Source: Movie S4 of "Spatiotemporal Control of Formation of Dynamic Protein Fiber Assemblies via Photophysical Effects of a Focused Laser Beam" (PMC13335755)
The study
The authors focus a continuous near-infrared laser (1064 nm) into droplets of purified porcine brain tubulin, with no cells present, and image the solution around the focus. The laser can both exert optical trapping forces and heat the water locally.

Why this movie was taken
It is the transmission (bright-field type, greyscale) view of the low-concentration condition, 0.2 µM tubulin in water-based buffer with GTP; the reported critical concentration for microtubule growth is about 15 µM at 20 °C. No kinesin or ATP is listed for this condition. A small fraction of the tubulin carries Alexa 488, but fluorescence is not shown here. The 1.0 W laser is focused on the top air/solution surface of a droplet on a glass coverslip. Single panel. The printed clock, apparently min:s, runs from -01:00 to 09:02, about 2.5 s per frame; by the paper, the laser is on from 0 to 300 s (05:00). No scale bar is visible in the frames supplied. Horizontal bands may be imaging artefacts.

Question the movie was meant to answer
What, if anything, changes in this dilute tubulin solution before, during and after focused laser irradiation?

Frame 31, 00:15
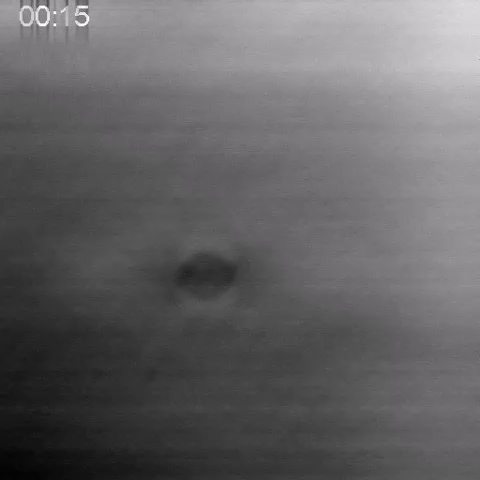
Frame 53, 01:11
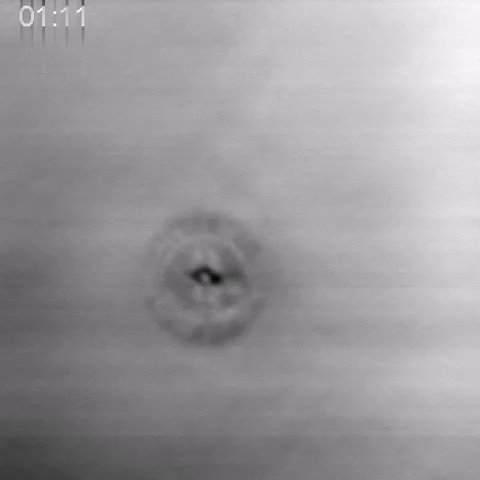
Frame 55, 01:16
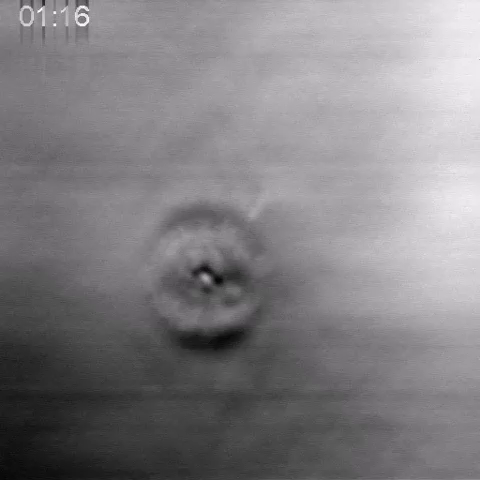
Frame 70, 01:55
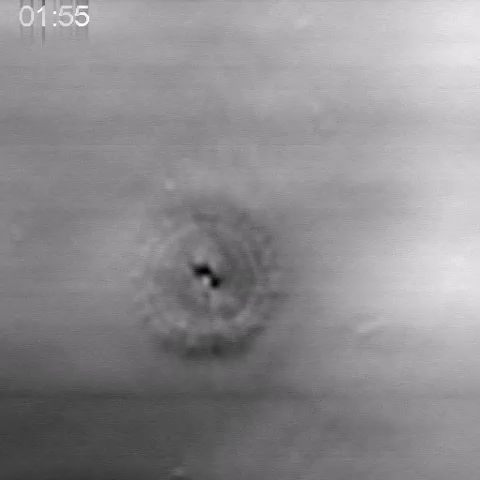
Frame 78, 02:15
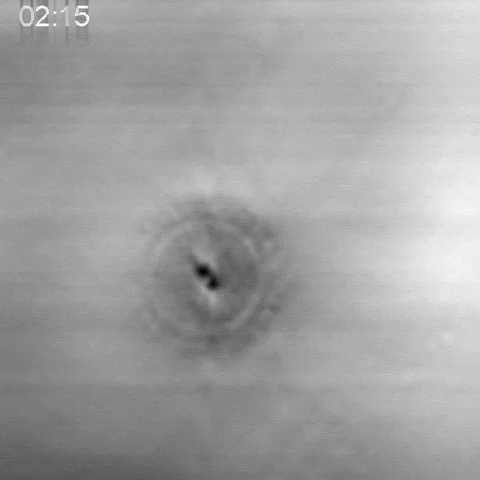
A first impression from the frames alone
Tubulin assembles into a visible body about 75-fold below its bulk assembly threshold, after a lag of about 10 s. Seen: the solution is featureless at 00:08, a dark oval appears at about 00:10, and it widens steadily. Background and the earlier companion reading: the solution is 0.2 µM against a critical concentration of about 15 µM, and labelled tubulin rises at the same spot. Inference: the laser drives local accumulation past a threshold. Heating alone should establish within seconds and cannot supply protein. Convection plus interfacial adsorption, with trapping of clusters once they scatter enough light, could explain both the lag and the continued growth. The lag may be the time needed to build a nucleus large enough to trap.

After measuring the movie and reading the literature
Laser gathers dilute tubulin; lag not established
A focused infrared laser gathers very dilute tubulin into a growing visible disc within seconds, as the paper already reports, but the apparent 10-second wait appears in only one of two dilute runs and does not show that a nucleus must form first.

The controls that would settle this finding (no tubulin, BSA, calibrated concentration, recorded laser trigger) do not exist in the material, so its cause remains untested. What can be checked is the event, its repeat and its timing.

The event is real. In 0.2 µM tubulin, contrast at the focus is near zero through frame 28 and drops by 27 grey levels at frame 29 (00:10), with an unchanged control zone. The oval shape is mostly row banding; the fluorescent disc of the same run is round. Labelled tubulin rises there too, by 0.1 grey at 00:08 and clearly at 00:10, and the disc reaches about 12 µm radius by 6 min. A body forms in 2 of 2 independent dilute runs. So tubulin is gathered from a solution too dilute to polymerise unaided. The paper says exactly this for this movie, with the same explanation of interfacial clusters, trapping and heating. Reviewed work reports comparable sub-saturation assembly for glycine and phenylalanine.

The lag does not hold as biology. It is near 10 s in 1 of 2 dilute runs; in the other the background falls at 00:01, presumably laser-on, and a spot appears by 00:03-00:05. One fit supports the lag (10.6 s) and another does not (3.7 s), so neither is usable. The clock also disagrees with the stated schedule: release occurs at 06:02-06:04, not 05:00, and near 06:00 in the other run. The figure's "300 s" panel matches frames near 05:50.

"Assembles" needs care as well. In the single polarised dilute run the first half minute shows a plain dark disc. A four-fold pattern stays at or below 0.007 between 6 and 35 s, while an injected 2% pattern is recovered. Against a long unaligned stage, a two-fold component near the late orientation appears by 35-65 s, and a weak early signal could be hidden by the bright background. Obvious quadrants come by about 01:50; at 20 µM they come from 6-11 s. Electron microscopy, at 20 µM only, shows microtubules amid amorphous material. Trapped apoferritin and lysozyme are described with condensate-first models.

The buffer also holds catalase and glucose oxidase, which may rival tubulin in mass here (my estimate).

Verdict: correctly seen, and already the paper's own result. That tubulin accumulates is supported; that the first body is microtubule, and that the lag marks a nucleus, are not.

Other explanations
1. Lag as growth of a trappable nucleus (about 0.1). For: S4 blank to 00:08; early integrated fluorescence extrapolates to 10.6 s. Against: 3-5 s in S6; faint fluorescence at 00:08; early area extrapolates to 3.7 s; frames about 2.5 s apart; no laser-on mark in S4; release about 2 s later in S4 than in S6, so if durations matched, the start was also about 2 s late. At reduced heating (85% D2O) growth is slower and first plotted at 60 s, which fits a rate effect and does not isolate a nucleus.
2. Purely optical effect such as a thermal lens or surface dimple (under 0.1 as whole cause). For: S6 background drops at laser-on and the first disc is smooth. Against: fluorescent disc with matching place, onset and size. A partial contribution to transmission contrast is likely.
3. Other protein in the body (contribution about 0.4, sole cause under 0.05). The buffer has 120 U/mL catalase and 6 U/mL glucose oxidase; at typical specific activities (my estimate) that is of the same order by mass as 0.2 µM tubulin. Against sole cause: Alexa-tubulin signal, later radial birefringence.
4. Heat alone lowering the threshold: argued against by the authors, 0.2 µM being below critical even at 45 °C. The 75-fold ratio uses the 20 °C value, so it overstates the deficit at about 40 °C.
5. Partial denaturation at the focus: allowed by the authors; TEM at 20 µM shows tubes amid amorphous material, and a remnant persists in S4. Likely part of the core.

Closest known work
Nearest: PMC13335755 (source, opened): same result and mechanism. Left as new: only the timing comparison and the order of disc and birefringence, which are too weak to count as a finding.
PMC10161235 (review, opened at passages): trapping-induced crystallisation from undersaturated glycine and L-phenylalanine, explained by trapped liquid-like clusters; glycine in water forms a liquid-like domain after 30 s at the air/solution interface that later becomes a crystal. Same: assembly below saturation, dense domain first. Differs: small molecules.
PMC12569677 (opened at passages): trapped apoferritin, with concentration, alignment, nucleation and elongation proposed. Differs: amyloid, about 30 min scale.
PMC12087825 (opened at passages): trapped lysozyme condensate and dense domain, two-step model. Differs: crystals.
PMC6959270 (search listing only): TPX2-tubulin co-condensates; needs TPX2, no laser.

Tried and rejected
Back-extrapolated start time: early area 3.7 s, radius -11.6 s, integrated fluorescence 10.6 s, 30-110 s area -21 s, 120-350 s area +15 s; model-dependent, unusable, and the 10.6 s goes against my reading. Frame 27 brightening (+7 grey) as a laser-on mark: not seen after row correction. First S6 four-fold test: off-target nulls too few or contaminated after 65 s, so repeated with flat-fielding and frame-wise errors; this weakened the claim of a long unaligned stage. 98 of 295 S6 frame steps are near-duplicates. Local concentration from fluorescence and S2-S5 brightness comparison: no calibration, gain unknown.

